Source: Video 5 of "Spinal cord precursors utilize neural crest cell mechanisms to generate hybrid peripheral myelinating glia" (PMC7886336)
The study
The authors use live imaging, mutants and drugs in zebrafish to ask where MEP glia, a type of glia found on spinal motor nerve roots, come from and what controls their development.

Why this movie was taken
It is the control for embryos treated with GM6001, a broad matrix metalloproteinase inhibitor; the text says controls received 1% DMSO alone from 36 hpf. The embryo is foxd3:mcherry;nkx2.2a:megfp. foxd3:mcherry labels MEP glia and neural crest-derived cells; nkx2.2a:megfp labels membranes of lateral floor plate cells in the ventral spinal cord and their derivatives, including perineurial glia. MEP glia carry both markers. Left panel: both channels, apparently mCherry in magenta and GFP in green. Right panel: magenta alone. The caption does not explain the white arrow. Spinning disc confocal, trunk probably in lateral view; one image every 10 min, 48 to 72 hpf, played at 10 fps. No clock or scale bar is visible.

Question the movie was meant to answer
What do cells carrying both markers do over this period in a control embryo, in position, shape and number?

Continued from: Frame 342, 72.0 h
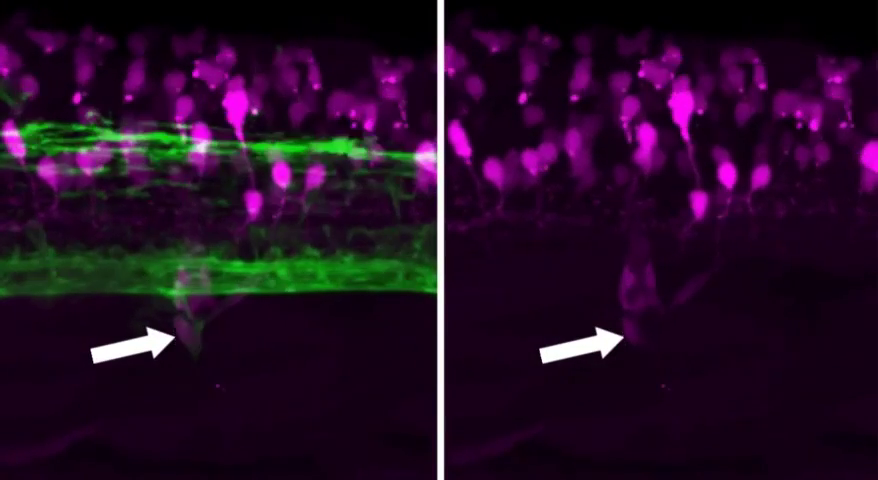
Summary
Motor axons leave the spinal cord through the motor exit point, and glia on the root help form the border between central and peripheral nervous systems. At 48.0 h, double-marked glia already sit against the ventral cord beside an mCherry-rich element that nearly lacks nkx2.2a reporter. The glia withdraw a long process between 48.3 and 49.0 h and stay at the border to about 55 h while mCherry-rich spots, probably vesicles, shift inside them. They then regrow a process, and from 55.5 to 56.6 h its bulge becomes an oval body outside the cord, probably as the cell body follows its leading process through the exit point. This cell rounds up at 59.8–60.0 h and a membrane wall splits it by 60.2 h, very probably a division on the root. The daughters lengthen at 60.6–61.6 h, shorten by 65.2 h while an oblique arm thickens, and probe outward again near 67.4 and 72.0 h. No labelled cells cross elsewhere in view. Inside the cord, an nkx2.2a-positive cell, probably an oligodendrocyte progenitor, divides at 63.8 h, and nkx2.2a-positive strands expand along an upper tract, especially after 68 h.

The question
The movie largely answers this. In position, one double-marked cell leaves the cord at the exit point (55.5–56.6 h) and remains on the proximal root, without sustained migration. In shape, it changes from a border cell with a process that retracts and regrows (48.0–55.5 h), to a bulb on a neck (56.6 h), a rounded mitotic form (59.8–60.0 h), two stacked compartments (60.2–61.6 h), a short, broad form with an oblique arm (65–67 h), and a tapered lobe with that arm (72.0 h). In number, one exited body very probably becomes two near 60.2 h. The mother rounds, membrane caps its distal end and a lasting wall forms, as in another control of the study, but with no nuclear marker here the final count is not fixed. Origin inside the cord is not shown, and MMP dependence needs the GM6001 comparison.

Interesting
1. nkx2.2a-positive strands, sparse at 48.0 h, form a dense upper tract by 72.0 h, and an nkx2.2a-positive cell divides in the cord at 63.8 h. Oligodendrocyte-lineage cells may be multiplying and starting to ensheath axons there. I am confident of the expansion and the division, moderately of the cell type. An olig2 or sox10 reporter plus a myelin reporter such as mbp would test it.

2. An oblique arm carrying both markers joins the root and, at 67.1 h, lines up with a process of a foxd3-positive neuron. A glial branch or daughter may be following that axon. Confidence is moderate, because overlap in depth could mimic continuity. A nuclear nkx2.2a reporter with single-neuron labelling would separate glia from axon.

3. An mCherry-rich element with almost no nkx2.2a reporter stays against the cord throughout and shows a dark centre by 72.0 h. It may be a neural crest-derived or neuronal cell beside the exiting glia, and axons or a vacuole could make the dark centre. Confidence is moderate that it is separate and low on its identity. A nuclear reporter and neural crest lineage tracing, imaged in three dimensions, would distinguish these.

